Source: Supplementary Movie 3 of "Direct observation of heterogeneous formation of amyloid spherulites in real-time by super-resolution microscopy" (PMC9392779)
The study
The authors image purified human insulin clumping into amyloid aggregates in a test system without cells. In their method, REPLOM, about 1 in 10,000 insulin molecules carries the dye Alexa Fluor 647. Each labelled molecule that binds an aggregate on the poly-L-lysine-coated glass gives a spot, which is located precisely and then bleaches.

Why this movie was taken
It shows the analysis of one aggregate. Insulin (5 mg/mL, pH 1.7) was pre-warmed to skip the lag phase, then imaged by TIRF, with 30 ms exposures every 20–40 s; this movie's temperature (45, 37 or 32 °C) and exact interval are not given. The panels are unlabelled; from the Methods they appear to be: top left, located spots (black dots) over a yellow-to-dark colour map, probably density; top middle, the minimum spanning tree linking neighbouring spots; top right, the area assigned to the aggregate (yellow on purple); bottom, that area ('Size in pixels') against frame number. Top axes are positions, probably in nm. No clock or scale bar.

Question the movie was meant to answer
How do the shape and area of a single insulin aggregate change over time?

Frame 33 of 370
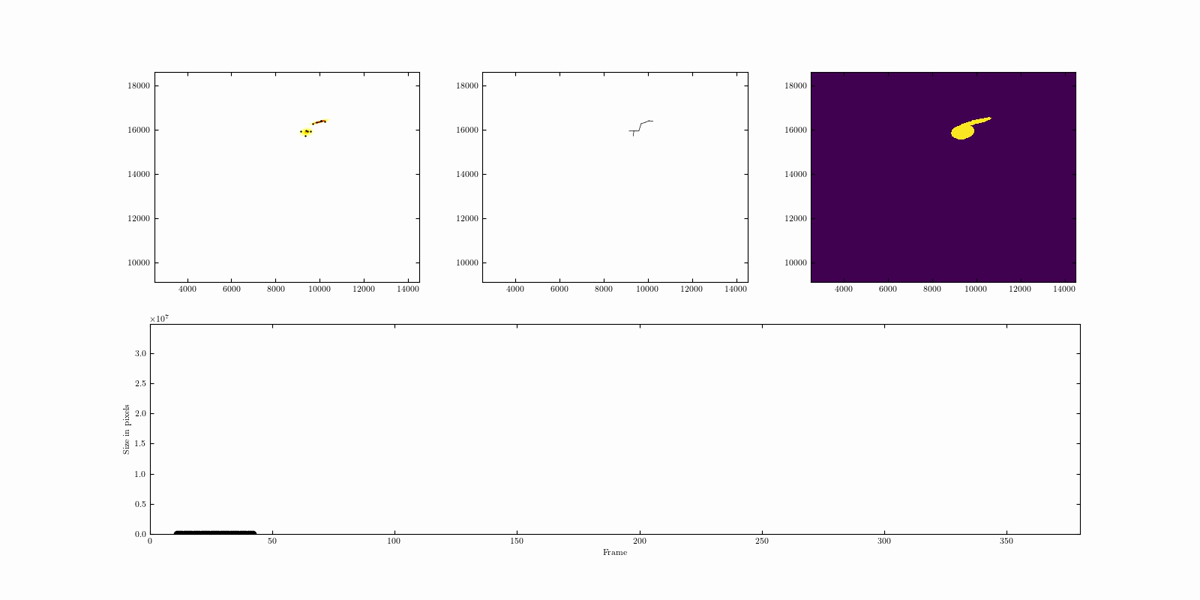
Human insulin, normally a soluble hormone, is here being driven into amyloid. In acid and warmth its stored hexamers are known to fall apart into monomers that partly unfold [PMC3221682], and these can stack into cross-beta fibrils. A rare nucleus forms first; fibril ends then template incoming insulin, while branching or new nucleation on existing fibril surfaces can build larger structures, including radial spherulites. Pre-warming should have carried the solution past the slow nucleation phase, so the movie can ask where one aggregate adds material: evenly all round, or preferentially in certain directions.

The aggregate appears here for the first time, with only about a dozen located molecules. They form a small cluster and a short neighbouring line, about 1.2 µm end to end if the axes are in nm, which the spanning tree joins and the area map renders as a compact body with a thin arm. With about 1 in 10,000 molecules labelled, each spot probably stands for thousands of unseen ones. Before this frame the panels are empty and the area is plotted at zero, so that flat stretch probably means too few spots to draw an aggregate and cannot show that insulin was idle. The arm may be an early directional fibril, but so few spots could equally represent two nearby seeds or sparse sampling of one core.

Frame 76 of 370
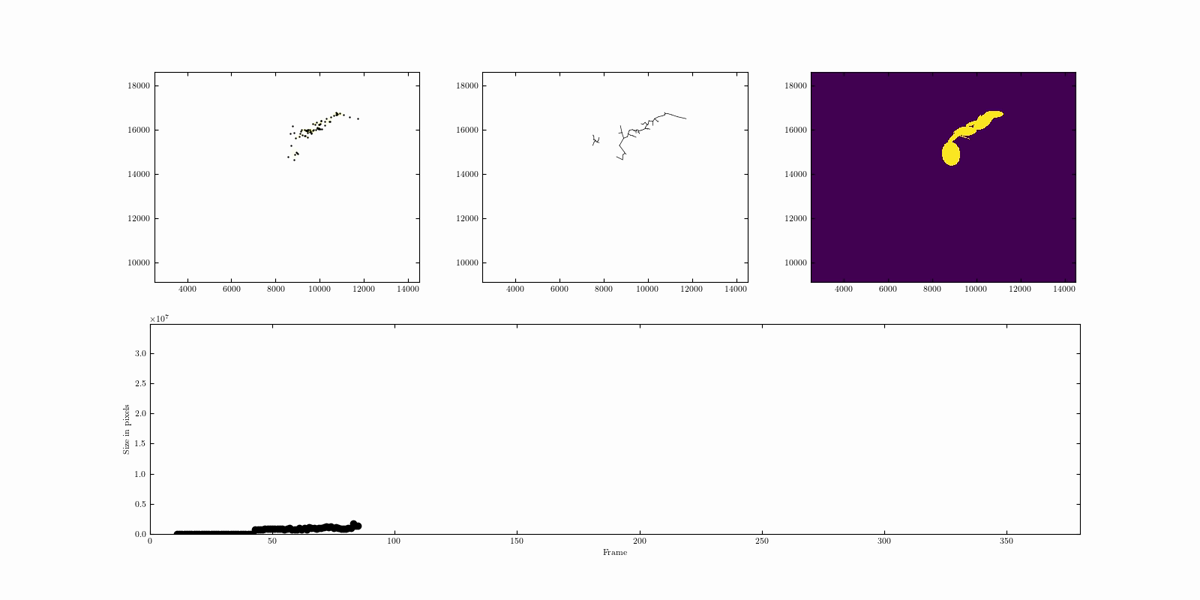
The aggregate is lengthening along one oblique axis rather than thickening evenly, as expected if insulin is added mostly at fibril ends. Newly bound molecules first filled the gap between the cluster and the line, which weakens the two-seed reading, though two seeds that merged remain possible. Short side branches then appeared at the cluster end. Late in the interval, molecules landed beyond both ends, stretching the outermost spots from just over 1 µm apart to about 3.5 µm if the axes are in nm. The cluster end also bends, perhaps because a new fibril branched there or nucleated on the existing surface.

The area step near plotted frame 43 is not a growth burst: it is where the first mapped outline, about 0.8 µm², replaces the zeros plotted while no aggregate was drawn. The plotted size matches the mapped area in square nanometres. Area then stays nearly flat before a small, unsteady late rise to about 1.5 µm². The rounded end rests on few molecules, so its width is uncertain. A small separate group appears only in the spanning tree and may be an independent seed.

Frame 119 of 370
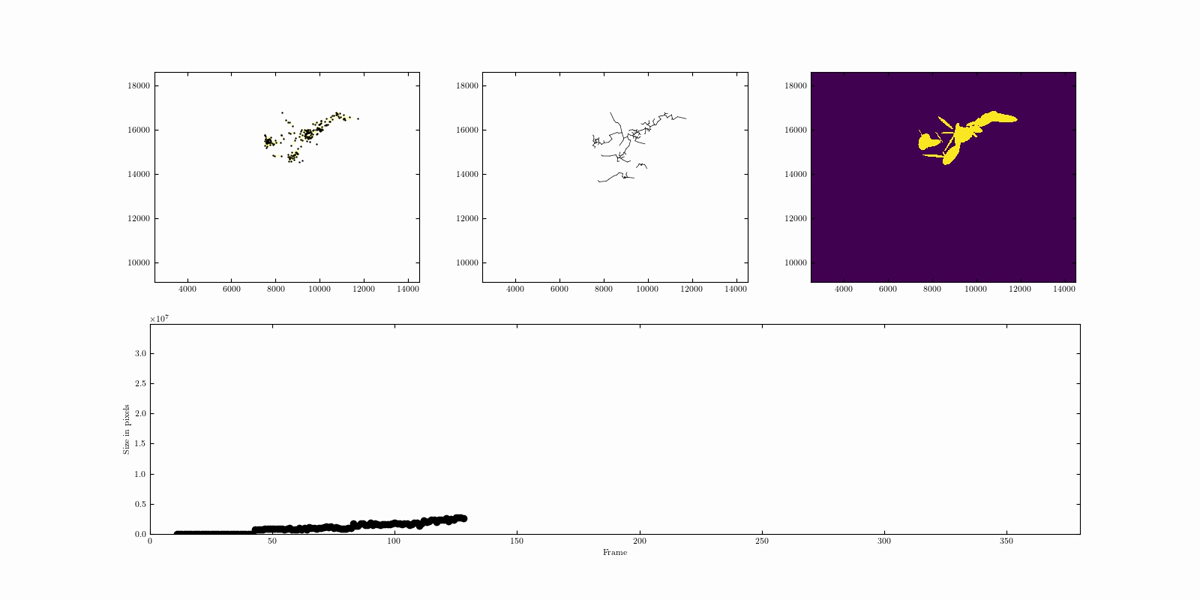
The aggregate has switched from lengthening along one axis to branching, and its growth is lopsided. New molecules bind mainly in the middle and around the bent end, where the spanning tree now sends out several arms, while the far tip of the original arm gains almost nothing beyond its earlier outermost spot. The bent end probably offers more growing tips, made by branching or by nucleation on fibril sides, while the quiet tip may be blocked or simply undersampled.

The small separate group gained molecules and was then linked to the main body by spots landing between them. It could be an independent seed that has merged, or a branch whose connection was too sparsely labelled to see. Area holds near 0.17 × 10⁷ until about plotted frame 110, then climbs to roughly 0.27 × 10⁷, so part of that rise is probably this group being counted in. The mapped outline reshapes repeatedly around persistent spots, so its thin spikes are not reliable fibrils. Two further groups remain unjoined nearby.

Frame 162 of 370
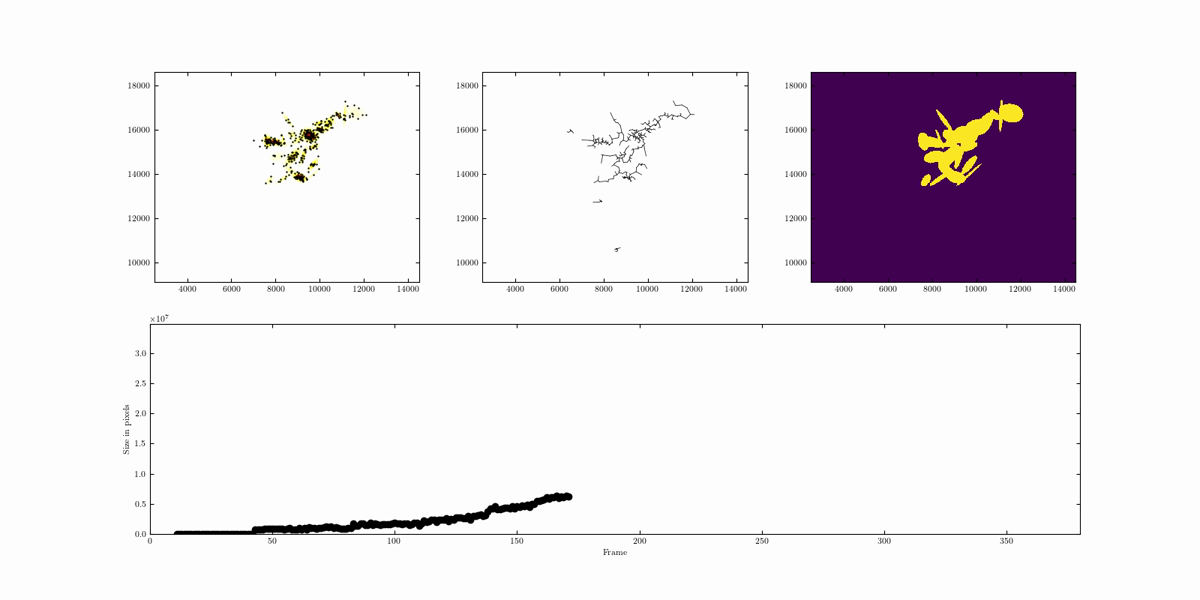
The aggregate is growing faster, both by filling in its branched side and by extending again at its far tip. Mapped area more than doubles, from about 0.27 to 0.63 × 10⁷, as expected if branching keeps adding fibril ends that recruit insulin. Part of this is accounting, though: the step near plotted frame 140 comes as the two neighbouring groups are linked in, so material that was already there starts to count. Those groups then keep gaining molecules, and the lower one becomes a dense hub. Whether they were separate seeds or sparsely labelled branches remains unresolved.

The second rise, around plotted frames 158–165, coincides with molecules landing beyond the far tip, where the spanning tree now forks. That corrects my earlier suggestion that this tip might be blocked; it was paused or undersampled. Its rounded end rests on few spots. Growth remains uneven, with dense hubs and open gaps rather than a radial spherulite. Small groups farther out remain unjoined and may be new seeds or stray binding to glass.

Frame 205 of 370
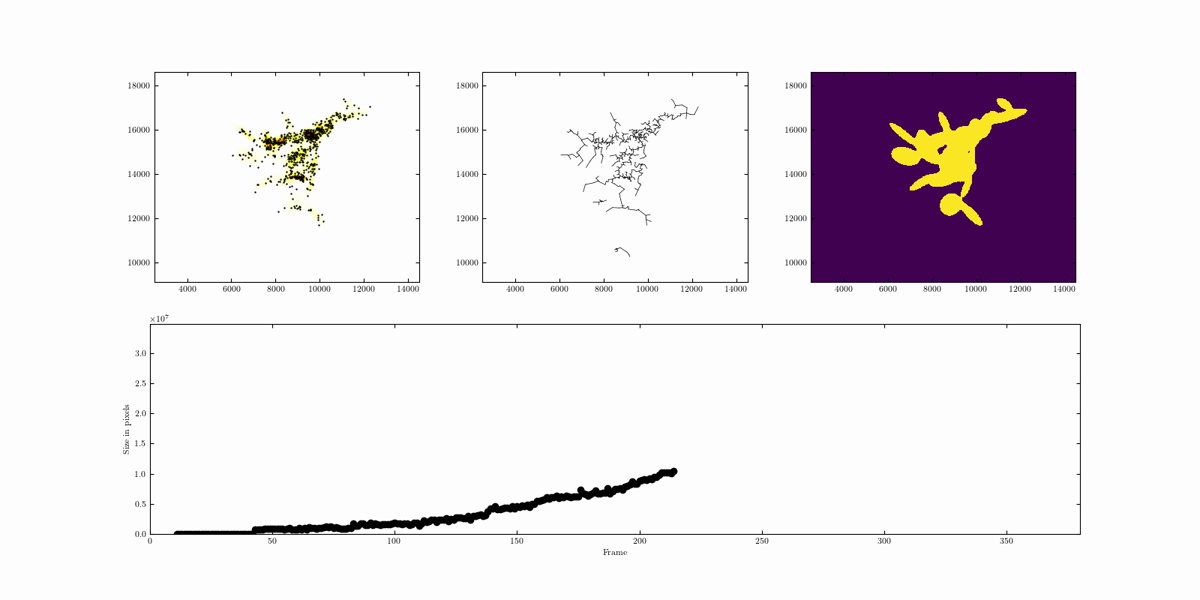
The aggregate is now spreading outward from its branched side, while the original far tip advances only slightly. From the dense lower hub, insulin first binds along a new downward arm, which then splays to both sides. On the side opposite the far tip, more short arms fan out, and one takes in a small group that had been separate. The new arms probably begin as fibrils branching or nucleating on existing ones. The body also fills in, closing most of the gaps I noted earlier, although the outer lobes rest on few molecules.

Area rises from about 0.63 to 1.03 × 10⁷, slowly until about plotted frame 190 and then faster; the brief peak near 176 is outline flicker. The gain only slightly exceeds the previous interval's, so the covered area is not keeping up its earlier doubling. Binding itself has not slackened: well over a third of the newly visible spots land inside the earlier outline, where they thicken the mass without enlarging it. Growth now points several ways but is still not evenly radial. Two small groups beyond the lower side remain unjoined.

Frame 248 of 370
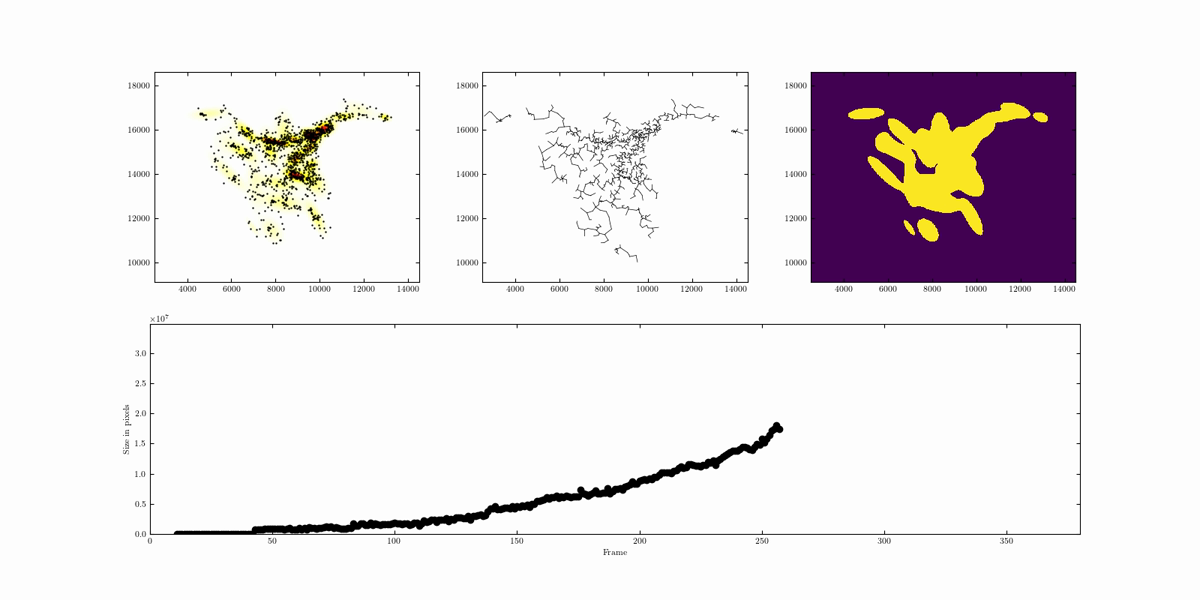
The aggregate is growing faster again, fanning out mainly from its branched side. New molecules extend the arms opposite the far tip and the lower arms, while the flank between the far tip and the lower arms barely advances. The far tip gains about 1 µm in steps until about plotted frame 247. It then pauses, and molecules keep landing in a small patch at the tip with none beyond it, which argues for a real pause over missed labels, unless the same dyes were located repeatedly. Many active fibril ends probably lie on the spreading side; the quiet flank could have few ends, or fibrils leaving the thin TIRF layer. Binding also continues inside, where the upper and lower hubs grow denser, so not all addition is marginal.

Area rises from about 1.03 to 1.75 × 10⁷, a larger gain than last time, so the slowdown I suggested did not persist. The steepest rise, after about plotted frame 247, is partly accounting: groups on the edge opposite the far tip and at the lower edge are counted in near plotted frames 252–254, and one at the upper edge joins last. It began before those joins, as the far tip and a lower arm lengthened. Whether the groups were independent seeds or undersampled branches remains open. The mapped islands and holes shift too much to be trusted as structure.

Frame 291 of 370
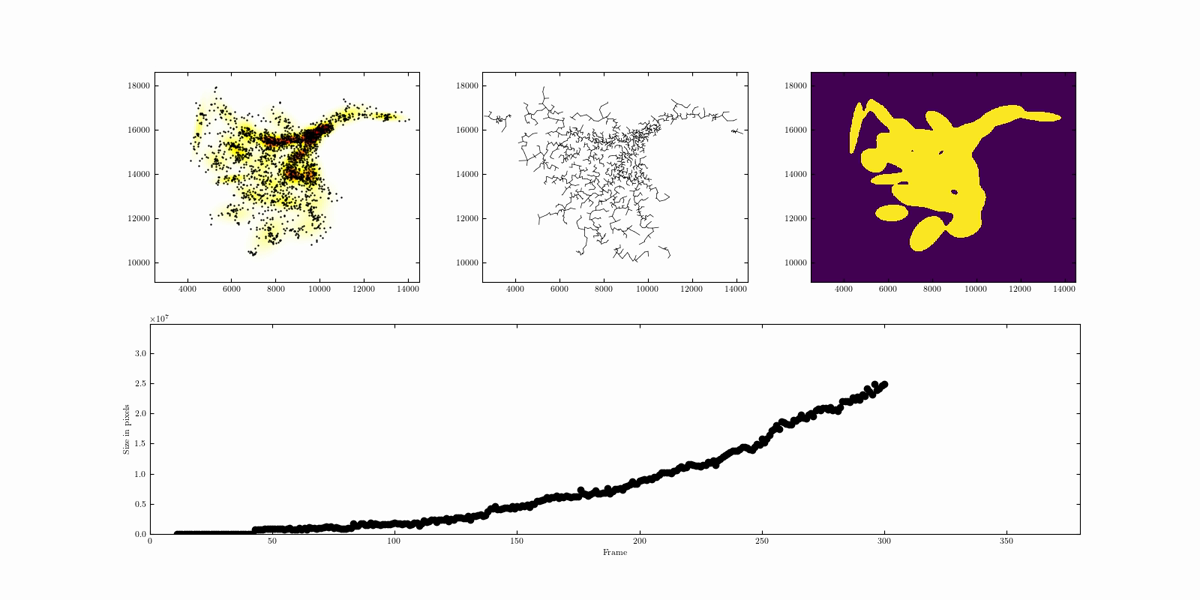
The aggregate keeps spreading at a nearly steady pace, adding about 0.16 µm² of covered area per frame, much as in the previous interval. Area climbs from about 1.75 to 2.5 × 10⁷. A margin advancing at constant speed around an ever larger body should add somewhat more each interval, so the margin is either easing slightly or active along only part of its length. Addition at fibril ends along that margin could still explain much of the curve without explosive multiplication, although linked-in groups also contribute.

Insulin still binds mostly on the branched side, where new molecules push the margin outward opposite the far tip and below the lower hub. The flank I called quiet has sprouted a short arm, supported by few spots, but remains deeply indented. The far tip at first only thickens, then resumes near plotted frame 272 and adds somewhat under 1 µm, so its stall was temporary; its arm stays narrow, probably because few branches form there. Both hubs also grow denser, suggesting insulin can still reach and bind inside the mass. Growth is therefore broadly fan-like, not a symmetric spherulite.

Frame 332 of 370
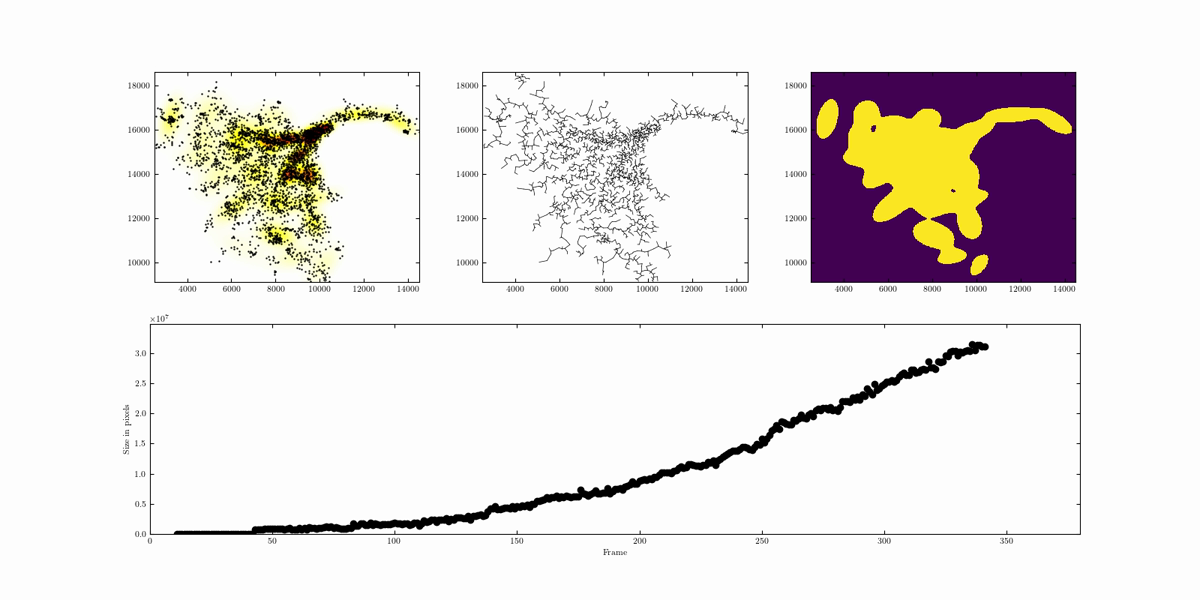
The aggregate is still spreading, at about the same 0.16 µm² per frame as before: area rises from about 2.5 to 3.1 × 10⁷ over a slightly shorter interval. Part of this gain is borrowed, because the steep steps near plotted frames 321–328 come as a group beyond the lower arms and then a distant group opposite the far tip are counted in. Both were already present in the spanning tree, so this is not sudden binding, and without them the margin would have spread more slowly. Fewer productive fibril ends or falling local insulin could explain that. The aggregate also reaches the edges of the plotted region, so some growth may be missed unless that region was simply fitted around it. The far arm's new downturn likewise follows the linking of a small group already near its tip.

Insulin also fills the branched side, and a dense patch forms among the lower arms, perhaps a new branching centre. The flank between the far arm and lower arms stays deeply indented, preserving the fan-like asymmetry.

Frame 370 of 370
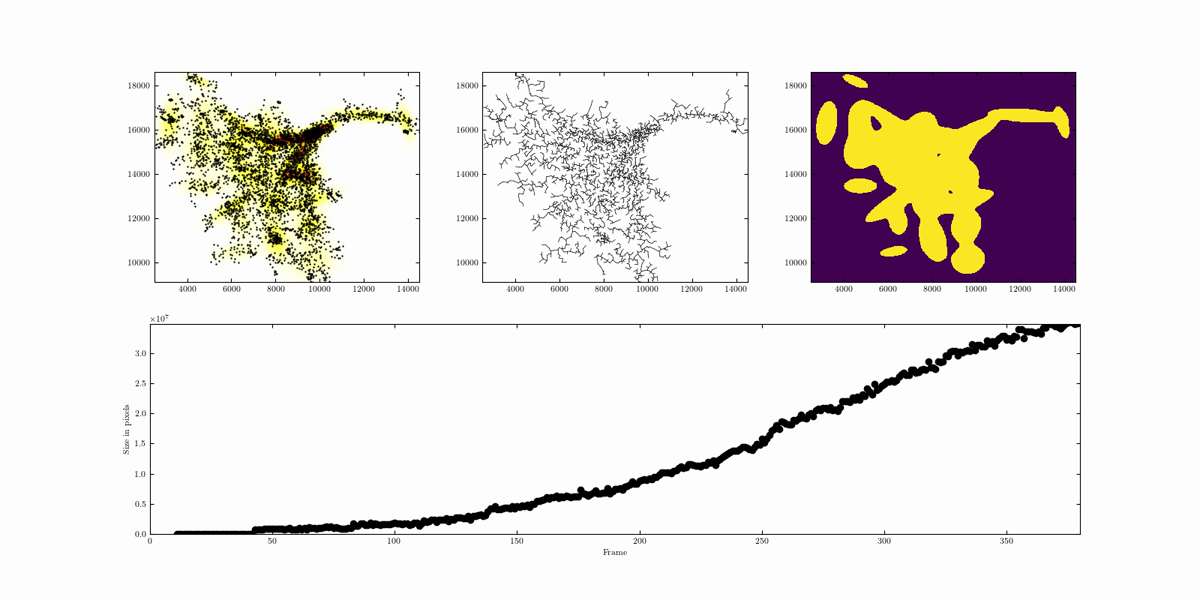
The aggregate is still recruiting insulin, but it now fills in about as much as it spreads. Mapped area rises only from about 3.1 to 3.5 × 10⁷, and the rate falls to about 0.09 µm² per frame, little more than half the earlier one. Molecules keep binding throughout the branched side, and the patch among the lower arms becomes a compact hub, so insulin is not exhausted. Falling insulin, fewer free tips at the margin or growth out of the TIRF layer could each contribute. The slowing is not made by the plot's upper limit, because the area map flattens too. Spots touch all four panel edges, but only a few on each side, so the region was probably fitted around this aggregate and little growth need be missing.

The far arm barely lengthens but gains a short side branch near its tip, supported by few spots. The islands newly mapped at the outer margin largely follow sparse groups already present, so they are not sudden new seeds. The flank between the far arm and lower arms stays open: this aggregate began nearly linear, then branched mainly on one side, ending as an asymmetric fan.

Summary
Acid and warmth push insulin into amyloid: fibril ends template incoming molecules, and branching or nucleation on fibril surfaces probably creates new ends. This aggregate first appears at frame 33 as about a dozen located molecules in a small cluster and short line; the zeros plotted earlier probably mean no aggregate was drawn. By frame 76 it has lengthened along one axis; by frame 119 it has branched, mainly at one end. Its branched side then fans out while one far arm stays narrow. The plotted size matches the mapped area in square nanometres: about 2.7 µm² at frame 119, 10 at 205, 25 at 291 and 35 at 370. Growth accelerates, runs near 0.16 µm² per frame from 205 to 332, then falls to about 0.09. Falling insulin, fewer free ends or growth out of the TIRF layer could explain the slowing. If each frame is one exposure at 20–40 s, the series lasts roughly 2–4 hours.

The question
The movie answers this well for shape and partly for rate. A nearly linear body (frames 33–76) branches (119), extends arms in several directions (205) and becomes an asymmetric fan (291–370), with one flank left open. Two other aggregates filmed in the same study end as much fuller bodies, so the lopsided growth here is not imposed by the analysis. Earlier work with this method separates isotropic from anisotropic insulin growth and describes a thin, dendritic phase and a branching phase in the latter [PMC12079458]; this one fits the anisotropic kind. Area stays low until about frame 100, accelerates, rises nearly linearly from about 205, then slows after about 325. Exact rates are less secure: some steps occur when existing groups are counted in, and early outlines rest on few spots. Spots reach the panel edges, but probably because the panel was fitted to them. One of the other aggregates also slows late and one does not, so one aggregate at unstated temperature and interval cannot show what is typical.

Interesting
1. The far arm advances, stalls and resumes while staying narrow. From about frame 238 to 262 molecules keep landing at its tip and none beyond, so this pause is probably real, though repeated detection of the same dyes could mimic it. Single fibrils of other amyloids, such as prion protein, also grow in a stop-and-go way, attributed to wrongly bound molecules at the tip [PMC10100569]. Denser labelling and tracking many tips would test this.

2. Small groups appear apart from the body and later join it, as at frames 102, 128–129, 243–248 and 312–315. They could be independent seeds, or branches whose connections went unlabelled or lay above the TIRF layer. Multiple nucleation sites have been proposed for anisotropic insulin aggregates [PMC10897458]. The joining is clear; the origin is not. Electron microscopy of the same aggregate, or two-colour seeding, could distinguish these.

3. Inner hubs keep gaining molecules while the margin spreads (frames 162–370). Insulin may penetrate the mass and nucleate on fibril surfaces, or bind stacked fibrils overhead. Labelled insulin in the study's control mostly stays put on this coated glass, so wandering of bound molecules is unlikely to fill the hubs. I am confident of the binding, unsure of the mechanism. Adding a second dye colour late, with three-dimensional localization, and blocking surface nucleation would help.

